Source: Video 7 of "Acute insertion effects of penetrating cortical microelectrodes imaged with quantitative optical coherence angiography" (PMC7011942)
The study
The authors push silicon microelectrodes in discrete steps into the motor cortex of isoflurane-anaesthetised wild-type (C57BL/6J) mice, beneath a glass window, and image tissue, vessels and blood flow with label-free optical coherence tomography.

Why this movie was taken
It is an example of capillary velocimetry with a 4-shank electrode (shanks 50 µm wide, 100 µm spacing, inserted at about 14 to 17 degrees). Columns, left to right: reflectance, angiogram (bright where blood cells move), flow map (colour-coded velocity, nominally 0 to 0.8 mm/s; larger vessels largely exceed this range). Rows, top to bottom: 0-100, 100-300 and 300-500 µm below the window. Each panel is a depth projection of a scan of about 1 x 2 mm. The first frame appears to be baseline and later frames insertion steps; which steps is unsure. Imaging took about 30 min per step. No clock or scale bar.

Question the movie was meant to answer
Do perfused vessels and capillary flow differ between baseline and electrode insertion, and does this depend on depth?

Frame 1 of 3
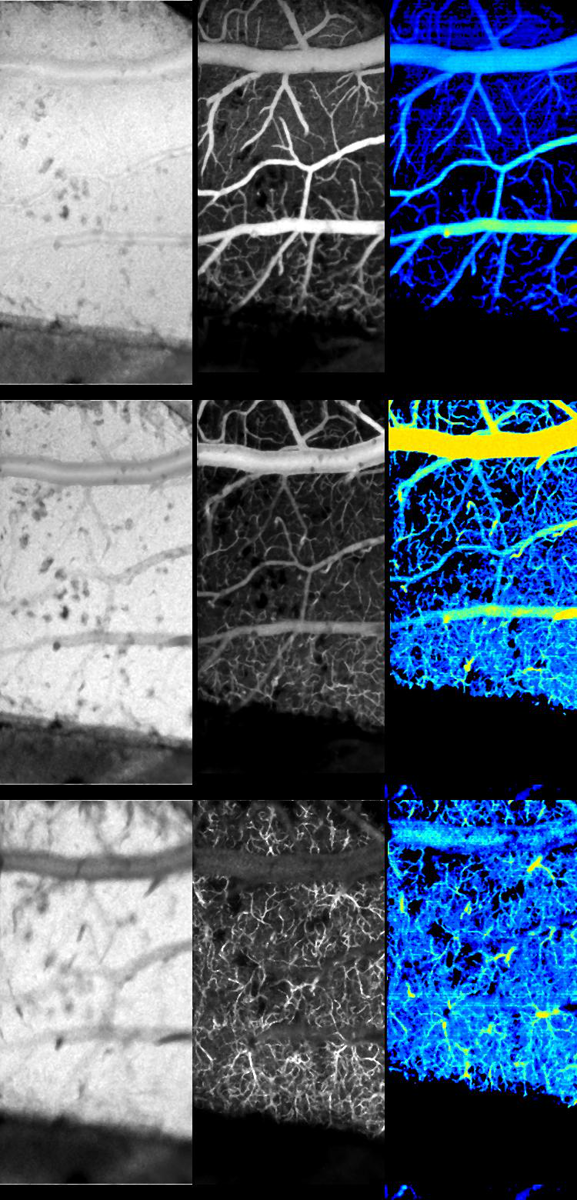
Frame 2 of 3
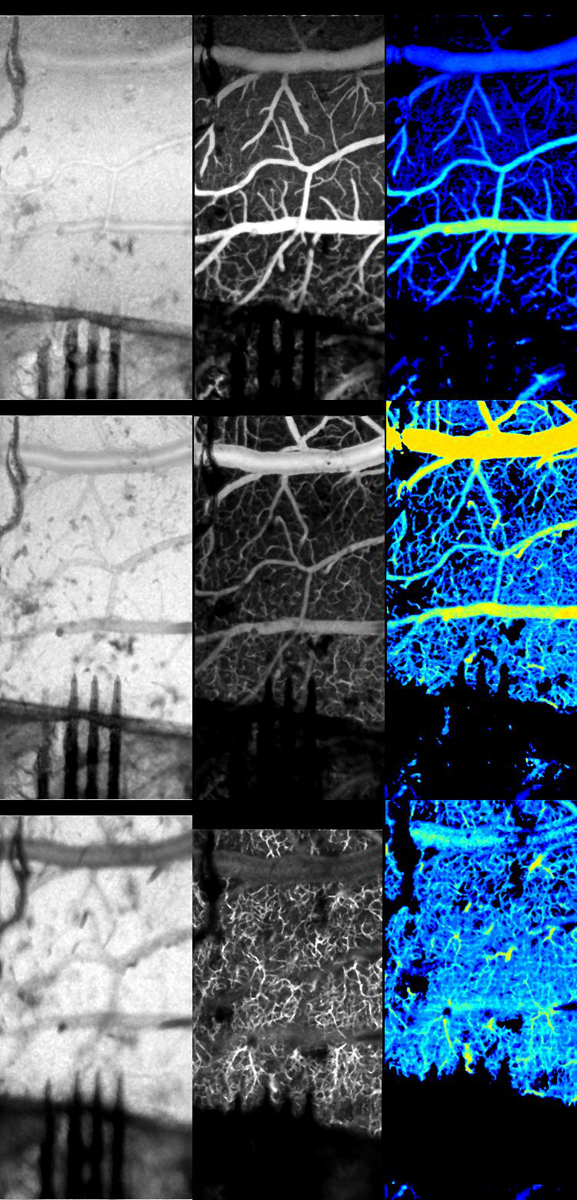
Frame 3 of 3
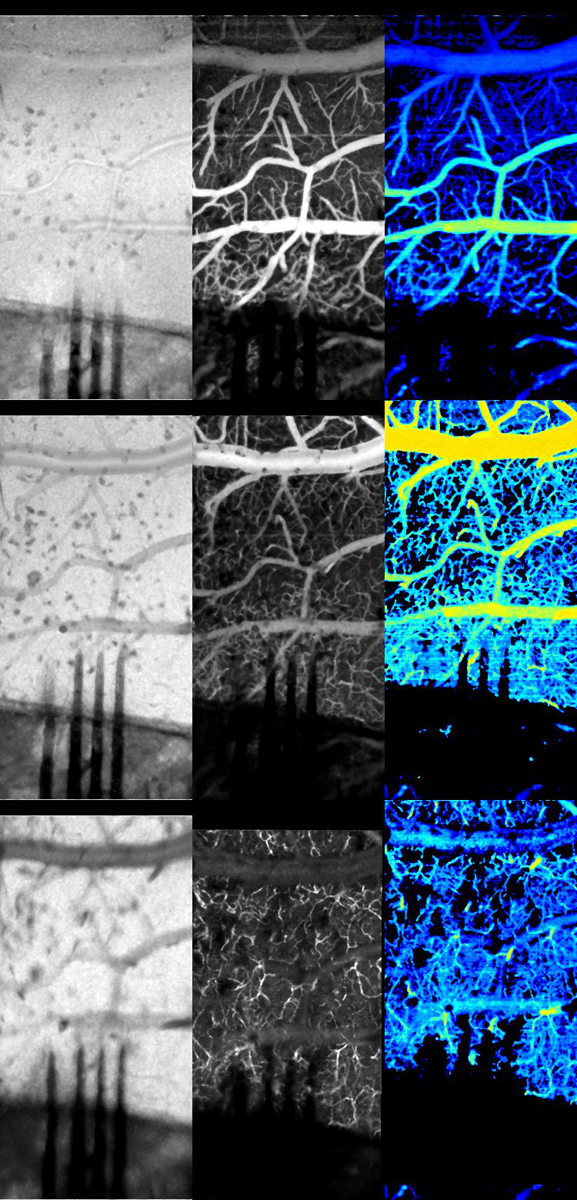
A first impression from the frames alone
Capillary flow readings change in opposite directions at two depths. Seen: in frame 3 capillaries at 100-300 µm read faster and keep their coverage while the 300-500 µm mesh thins. Inference: blood may be redirected to superficial layers if deep resistance rises. A shallower focus would give the same pairing. A seesaw tilt alone fits less well, because deep thinning occurs near both pial vessels.

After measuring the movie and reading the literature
Shallow flow rises while deep flow signal fades
In one mouse, capillaries 100-300 µm deep read faster in the last frame while the 300-500 µm network faded after a brief rise; the paper already reports the start-to-end contrast, and the movie does not show that blood was diverted between layers.

What cannot be settled comes first: one mouse, three frames, projections only. The cause of the opposite changes was not tested and cannot be tested here.

What is seen is solid for this animal. As a four-shank electrode advances, the same capillaries 100-300 µm deep read faster (median 1.70, 1.92, 2.20, ordinal colour scale), while those at 300-500 µm rise and then fall back (1.71, 1.81, 1.68) and the mesh thins (coverage 0.89, 0.94, 0.82). The two changes are opposite in 76 of 112 blocks against the first frame and 83 of 112 against the second. The first reader's observation holds, with one qualification: deep capillaries that stay visible are not clearly slower than at the start (-0.05, CI -0.10 to 0.01); most of the loss from baseline is in coverage.

The shallow rise has an ordinary explanation. Four of five sampled pial vessels widen, though the largest does not, and the one no-electrode movie opened with rising flow behaves similarly, except that its deep layer rises too. The paper reports increases in two of four controls.

The deep fade remains undecided. Against baseline, it disappears where deep reflectance held (-0.03, CI -0.17 to 0.10, n=39) and tracks reflectance loss (r=0.38), which suggests lost sensitivity. Against the second frame it does not: 30 of 35 such blocks still fall, as do 16 of 17 bright deep vessels. Shallow reflectance fell as well while shallow flow rose, so reflectance loss alone does not lower readings. I put mainly measurement at about 50% and a true fall from the frame 2 high at about 40%.

Diversion of blood between layers is not supported. The depths were scanned separately at two focus positions, about 7 minutes per scan. Local changes correlate positively, though shared shadows could cause that and a window-wide diversion could escape the test. Shank-centred loss has no distance trend against baseline and a weak one against frame 2.

None of five other movies opened shows this pattern at comparable size; two show small opposite-sign steps the other way round. The source paper reports the finding in its text and in Fig. 11(f), offers no mechanism in the text read, and warns about deep-signal accuracy. Figs 9 and 12 plot 4-shank animals without naming them. What this check adds is a caution: Fig. 11(f) leaves out the middle step, where deep flow first rises, so the described decrease is partly a return from that rise.

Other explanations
A. Blood diverted to superficial layers because deep resistance rises: about 10%. The needed test (resistance, or simultaneous flow at both depths) cannot be run; the two depths are separate focus scans, each about 7 min. For: 76-83 of 112 blocks have opposite signs; deep vessels fall from frame 2; arterioles dilate. Against: block changes at the two depths correlate positively, r=0.34 and 0.27, though shared shadow pushes that way and a window-wide diversion need not give local anticorrelation; surviving deep capillaries are not slower than baseline overall.
B. Local deep flow loss caused by the shanks: about 20%. For: thinning beside shanks; no control in the paper fell. Against: no distance trend against baseline (r=-0.10); against frame 2 weak trend (r=0.23; -0.35 to -0.40 within 140 px, -0.23 beyond), which mildly favours it.
C. Focus shift: about 20% as a contributor. Fig. 2(d) draws focus near 100 µm for slices 1-2 and near 450 µm for slice 3, so one shift must move both scans. Deep capillary width does not broaden, against strong blur only.
D. Depth reslicing or tilt: about 10%. Same-slice patterns persist and cross-slice flow correlations stay near zero, a weak test; the top large vessel does change depth relative to the window. The plot against depth below the pia cannot be made.
Percentages in A-D overlap with the two parts above and are not meant to sum to 100.

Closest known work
PMC7011942 (opened, source): same animal and same baseline-to-step-3 observation. Left as extra here: the deep rise at the intermediate frame, matched-capillary readings returning to about baseline, and the reflectance association; these qualify it and are not a new phenomenon. PMC7495356 (opened, passages only): depth-resolved OCT angiography, whisker response largest in layer IV; no electrode, no opposite signs in the passages read. PMC8785979 (opened, passages only): false deep signal from multiple scattering under vessels; a relevant artefact, not the result. PMC5841298 and PMC6636997: search abstracts only, not opened.

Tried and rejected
Slice swap or large depth shift: no support. Strong defocus: no broadening. Uniform angiogram scaling as proof of artefact: rejected, real changes in SD002 and SD003 scale likewise. Reflectance loss as full explanation of the deep fall: rejected for the fall from frame 2, not for the change from baseline. My earlier statement that penetrating vessels 'mostly change little' was wrong against frame 2 (16 of 17 fall) and is withdrawn. My earlier 'not graded with distance' rested on one column strip; the whole-field test gives no trend against baseline and a weak one against frame 2. Local seesaw: correlation is positive. A check reflectance values ignored a 13-row offset and are not used; aligned reflectance matches only moderately (pattern r=0.71) and is display-scaled. Searches found no closer report than the source.

